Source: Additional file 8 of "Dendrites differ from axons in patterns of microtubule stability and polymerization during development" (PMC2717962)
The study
The authors use immunostaining for modified tubulins and live imaging of a microtubule plus-end marker to compare microtubules in axons and dendrites of cultured rat hippocampal neurons (embryonic day 18) at several ages in culture.

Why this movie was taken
It is part of the analysis of the direction of microtubule polymerization. It shows the dendritic arbor of a neuron at 3 days in vitro, transfected with EB1-GFP; no drug treatment is mentioned. EB1-GFP binds the plus-ends of growing microtubules, so a growing end appears as a small bright moving spot (a comet) over diffuse fluorescence. Movement away from the cell body is called anterograde, towards it retrograde. Single greyscale widefield fluorescence panel, one focal plane, kept at 34.5 to 36°C. The file has 16 frames. The frame interval is not stated for this movie (the methods give continuous 600 ms exposures, or time series with 750 ms or 1 s exposures). There is no clock or scale bar in the frames.

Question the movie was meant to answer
Where in the dendritic arbor are microtubules polymerizing at this age, and in which direction do the growing ends travel?

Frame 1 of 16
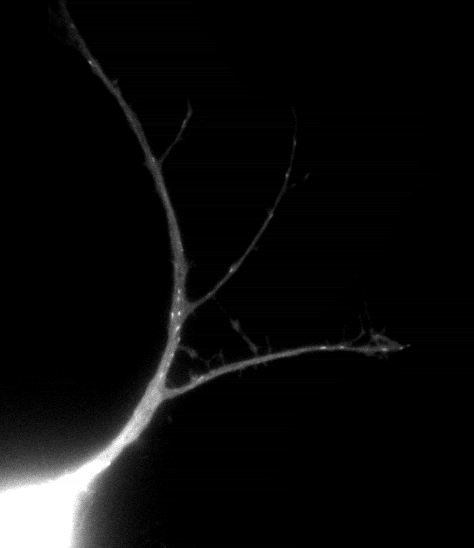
This young hippocampal neuron is building a dendritic arbor on microtubules, which support its branches and serve as tracks for motor-driven transport. A thick primary dendrite leaves the cell body and gives rise to thinner branches, one of them ending in a small growth cone with fine filopodia. EB1 binds the stabilising cap of recently added tubulin at a growing plus-end and is lost as the lattice behind it matures. An EB1-GFP comet therefore marks a microtubule that is elongating, while stable or shrinking ones stay unmarked, and its path reveals that microtubule's polarity. In other work, axonal microtubules point almost uniformly plus-end out, whereas dendrites hold both orientations; the movie asks where growth occurs here and which way it runs.

Polymerization already appears widespread. Compact EB1-GFP spots cluster in the main shaft around the second branch point and are scattered along the thinner branches, with several in the growth cone and near its tip, so growing ends probably reach the most distal dendrite. Few spots stand out near the cell body, but the thick, bright cytoplasm there could hide them. One frame cannot give direction, nor separate true comets from static aggregates; movement must decide both.

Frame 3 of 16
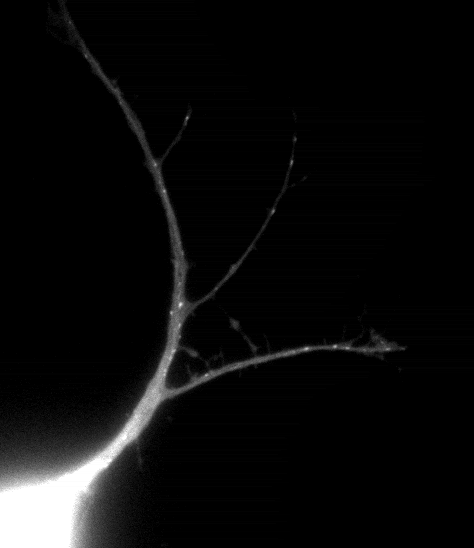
Microtubules are growing at several levels of the arbor at once, and most ends that can be followed advance away from the cell body. One EB1-GFP comet climbs the main shaft past the second branch point, in steps similar to those of another ahead of it. Others move outward in the distal shaft, the short side branch, the long thin branch and the base of the lower branch. These are therefore plus-end-out microtubules, and their steady progress fits polymerization rather than static aggregates.

One bright comet runs the other way. Where the short side branch joins the shaft, it steps toward the cell body at both successive frames, by about as much as the outward comets, so it probably caps a minus-end-out microtubule. A fainter spot along the shaft's edge, beyond the second branch point, shifts the same way but is too dim to count yet. The dendrite thus seems to hold both orientations already.

In the growth cone, spots seem to shift tipward and a new one appears in its upper lobe; probably microtubules are exploring it as its filopodia, likely actin-driven, change shape. The spot in the long branch's swelling creeps only slightly outward and dims, so it may be a slowing end.

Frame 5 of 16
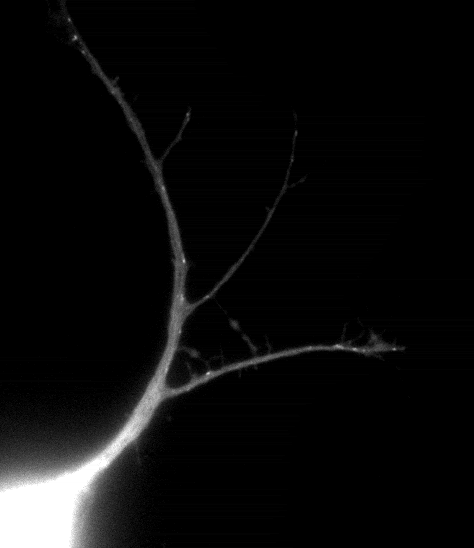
Growing microtubules keep feeding the dendrite's distal end. In the growth cone and the stretch leading into it, three EB1-GFP comets appear to advance tipward by similar distances, as expected if separate microtubules elongate at comparable rates. A spot where the cone widens barely shifts, so it may be a paused end or an aggregate.

Growth is also episodic. The spots in the upper lobe and at the leading tip disappear, as does one midway along the long branch and some in the main shaft. Those ends probably paused or underwent catastrophe and lost their EB1 caps, although departure from the focal plane could look the same. Meanwhile new spots light up near the end of the main shaft, too ambiguous to assign a direction.

Growth toward the cell body becomes firmer. The faint spot at the shaft's edge beyond the second branch point brightens and keeps stepping toward the cell body at every frame, which identifies a minus-end-out microtubule that is polymerizing. The retrograde comet at the base of the short side branch also continues past the junction but dims almost to the background, perhaps by slowing or leaving focus.

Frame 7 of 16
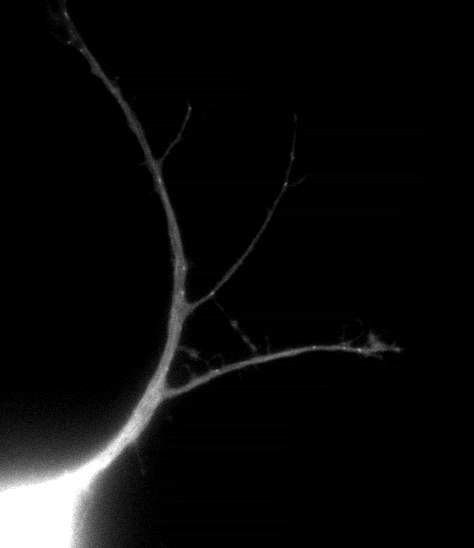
The dendrite holds microtubules of both orientations, growing side by side. In the shaft beyond the second branch point, one EB1-GFP comet keeps moving toward the cell body, dimming a little, while just proximal to it another advances outward, so oppositely oriented microtubules grow within one short stretch. The retrograde comet near the base of the short side branch brightens again and takes clear steps toward the cell body. Its steps are no shorter than those of outward comets, which favours polymerization over slow sliding of a microtubule. Early neurites elsewhere also mix orientations, with outward growth commoner (PMC12718633).

Plus-end-out growth still predominates among the traceable ends. The comet in the lower branch keeps advancing, two more move along the stretch into the growth cone, and the cone's leading comet nears the tip and becomes diffuse, perhaps as growth falters there. At the far end of the main dendrite, two neighbouring ends part: one continues along the shaft, and the other turns into the thin lamella beside it, so microtubules probe that flattened edge too. At the base of the long thin branch, a comet steps outward and then slows, probably pausing. The barely shifting spot where the cone widens is gone, so a permanent aggregate is less likely.

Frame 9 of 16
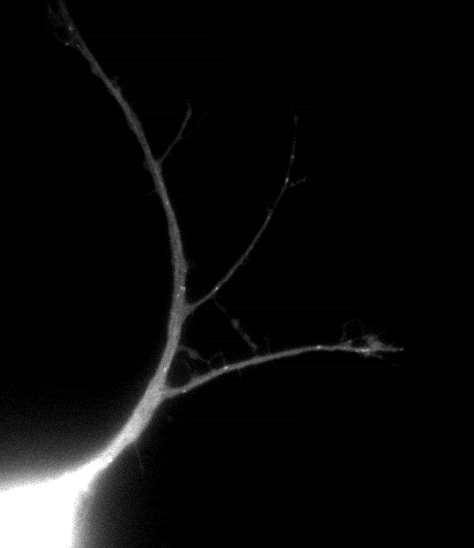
Plus-end-out growth continues, led by a long run in the lower branch, where one EB1-GFP comet advances distally at every frame in similar steps. A second, farther along that branch, moves outward more slowly, briefly dimming before sharpening again. At the base of the long thin branch, the comet I thought was pausing has kept advancing. In the main shaft, the comet just beyond the second branch point also continues outward, and another spot appears just proximal to it.

The two retrograde ends part ways. The one beyond the second branch point slows, fades and is lost, probably through a pause or catastrophe, although defocus remains possible; the loss ends its growth but does not undo the polarity its long track revealed. The one below the short side branch is still creeping toward the cell body, though it dims, while a new spot lights up proximal to it.

In the growth cone, EB1 signal gathers into a streak where the cone widens, probably closely spaced or overlapping growing ends. The leading spot is compact again at the extreme tip, arguing against my suggestion that its growth was failing. Yet the cone's front has narrowed and dimmed since the first frame while its body has brightened, so its contents are probably drawing back from the leading edge even as one microtubule reaches the tip.

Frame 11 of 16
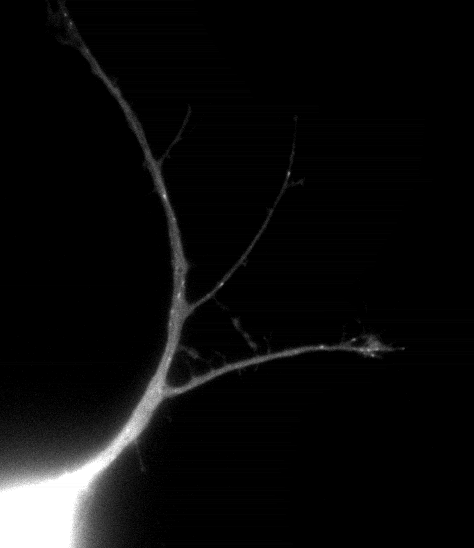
Growth keeps delivering plus-ends to the distal dendrite, and the growth cone now shows them as separate ends. The streak where the cone widens has become several EB1-GFP spots, one in the lower lobe, supporting the idea of closely spaced growing microtubules. Another end, which set out from the cone's neck rather than from the streak, brightens as it runs into a small side protrusion, so microtubules seem to be spreading into several parts of the cone while a looping filopodium beside it disappears.

Outward comets also advance in the thick shaft near the cell body, in the shaft near the first branch point, in the shaft just below the short side branch, and at two levels of the long thin branch, where the swelling's EB1 signal moves out too. Below the short side branch, the retrograde end and this outward one approach until they can no longer be told apart, so growth in both directions shares that stretch. Growth still ends locally: the long run in the lower branch vanishes, probably through catastrophe or pausing.

Beyond the second branch point, one spot stays put beside a slowly advancing comet, perhaps a paused end or an aggregate. At the base of the lower branch, EB1 signal steps toward the shaft and then dims, probably another end growing toward the cell body, though two neighbouring spots confuse the match.

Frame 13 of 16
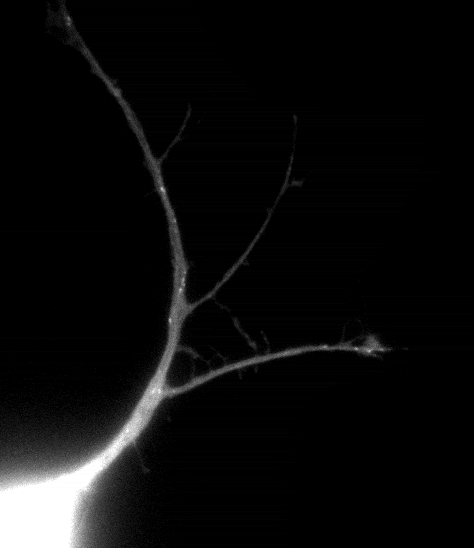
Microtubules in the growth cone are exploring rather than settling. The EB1-GFP spots in the side protrusion and lower lobe are gone, so those ends probably paused or underwent catastrophe, or left focus. Other spots remain along the cone's axis, while the one at the extreme tip becomes faint and diffuse. The looping filopodium is visible again, so its earlier disappearance was probably defocus rather than retraction.

Growth also turns over elsewhere. In the long thin branch, both comets are lost, the outer one after a last small outward step. Below the short side branch, the outward comet keeps advancing at every frame. Beyond the second branch point, neighbouring ends creep outward in small steps, making a static aggregate less likely there. Just proximal to that branch point, another comet brightens and steps outward.

The retrograde candidate at the base of the lower branch brightens slightly nearer the shaft, then a dim spot remains there while two appear in the shaft at the junction. Its steps toward the shaft have shortened to almost nothing, so it has probably stalled at the junction; its direction fits a minus-end-out microtubule, but less securely than the longer tracks higher in the shaft.

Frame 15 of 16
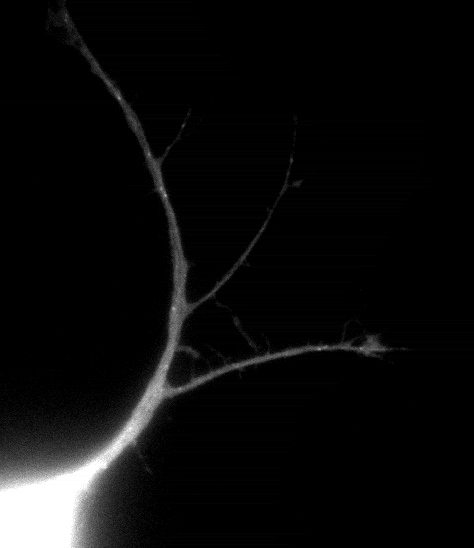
Retrograde growth appears at two further places. In the distal shaft, and in the shaft just below the short side branch, an EB1-GFP spot steps toward the cell body at both successive frames, while fixed landmarks nearby barely move. Their steps are about as long as those of outward comets, so these are probably minus-end-out microtubules growing at an ordinary rate, though the tracks are short. Below the short side branch an outward end sits close by, and the two become separable only as they move apart.

Plus-end-out growth continues alongside them. EB1 signal that had reached the long branch's swelling now moves beyond it as a discrete comet, and in the thick shaft near the cell body a spot edges outward. The comet near the second branch point steps outward, then nearly stalls. The two ends just beyond that point fade away, so turnover remains rapid.

At the lower junction, the earlier spots vanish and others light up farther out in the shaft; that larger jump leaves their identity unclear, and the stalled retrograde candidate there is lost. In the growth cone, discrete spots give way to a dimmer axial streak, suggesting fewer or overlapping growing ends. A spot nearer the cell body barely moves and may be paused.

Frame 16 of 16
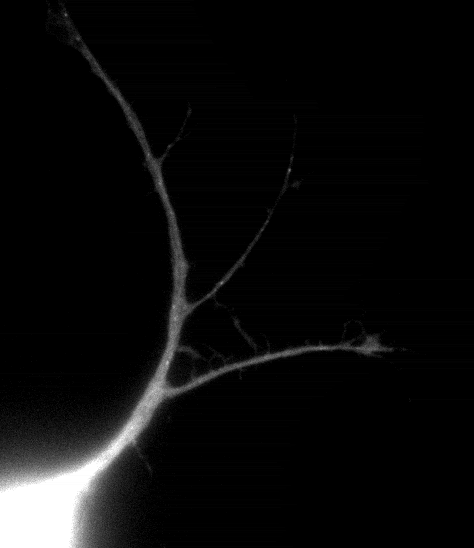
Microtubule growth stops at some sites and appears at others within one frame, while the arbor's shape barely changes. Both recent retrograde ends, in the distal shaft and below the short side branch, lose their EB1-GFP spots through catastrophe, pausing or defocus, leaving their tracks too short to be decisive. The outward end beside the second one steps on. In the long branch, a spot now lies nearer the cell body than the previous comet, but the gap spans several ordinary steps, so it is more likely a second end emerging from the swelling than a retrograde one.

Ends light up near that branch's base and just proximal to the second branch point. Between the two branch points, a brighter comet appears to step outward. The growth cone loses its spot where it widens, leaving a diffuse axial streak and no clear advancing end.

Overall, microtubules polymerize from the main shaft to the growth cone, with traceable ends mostly moving anterograde. Two long retrograde tracks, one below the short side branch and one beyond the second branch point, establish that minus-end-out microtubules also grow here, as a minority whose exact share this one arbor cannot fix.

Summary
This neuron supports its young dendrites with microtubules that grow in short, local runs, and EB1-GFP marks their plus-ends only while they elongate. Growing ends occurred throughout the visible arbor from the first frame. Their steady outward steps by frame 3 identified many as plus-end-out microtubules. One end climbed the main shaft past the second branch point for about 13 frames; one in the lower branch kept growing outward until about frame 10 and was lost by frame 11. Two ends grew toward the cell body from the first frame: one from the base of the short side branch down the shaft (frames 1–10), and one beyond the second branch point (frames 1–8), approaching an end growing outward. In the growth cone, a streak of overlapping ends at frame 9 separated by frame 11, while another end ran from the cone's neck into a side protrusion; the lower-lobe and side-protrusion spots were gone by frame 13. Ends kept appearing and vanishing through frame 16, probably through pausing, catastrophe or defocus. The arbor barely changed shape, apart from the growth cone's front thinning. Elapsed time and growth speed remain unknown because the frame interval is not given.

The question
The movie answers much of the question. Microtubules polymerize from the thick proximal shaft, where a few ends can be followed outward (frames 8–16), through the thin branches to the growth cone and the lamella at the main dendrite's far end. Most traceable ends travel anterograde. Retrograde growth is also real: the two long tracks of frames 1–10 step as far per frame as outward comets, and shorter ones occur at the lower branch's base (frames 4–6, 9–13), in the distal shaft (frames 12–15) and below the short side branch (frames 13–15). About five retrograde tracks stand against some twenty outward ones, a rough ratio because many shaft spots cannot be matched between frames. In other work, stage 3 hippocampal neurites hold a median of about 29% minus-end-out microtubules, and EB comets are mostly anterograde (PMC12718633). Bright cytoplasm hides ends near the cell body, and one neuron cannot represent this age.

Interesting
1. EB1 signal recurs at the long branch's swelling, beside a small side protrusion, and discrete ends leave outward (frames 6–16); one end appears there at frame 6 and runs through it. The swelling could be a pausing or rescue site, or could nucleate microtubules locally; I am moderately sure of the recurrence but not of the cause. Faster imaging with labelled tubulin, plus γ-tubulin depletion, could distinguish these.

2. The growth cone's front thins and dims from the first frames, losing over half its signal by frame 16, while its body brightens to nearly twice its starting level by frames 11–14. Overall brightness stays steady, so bleaching does not explain this. The cone may be consolidating or withdrawing its leading edge, although defocus could contribute; compact ends still reached the tip until about frame 12, so microtubule loss did not clearly come first. Imaging a membrane marker with EB1 in several planes, then applying low-dose nocodazole, would test the order.

3. A filopodium-like process near the cell body, not visible in frame 1, is present by frame 2, lengthens a little by frame 6 and then swings outward, without a clear comet inside. It may be actin-driven and could precede a branch. Its sudden appearance may be partly a change of focus, and its fate is unknown. Longer imaging of actin and EB1 would show whether microtubule entry predicts its survival.

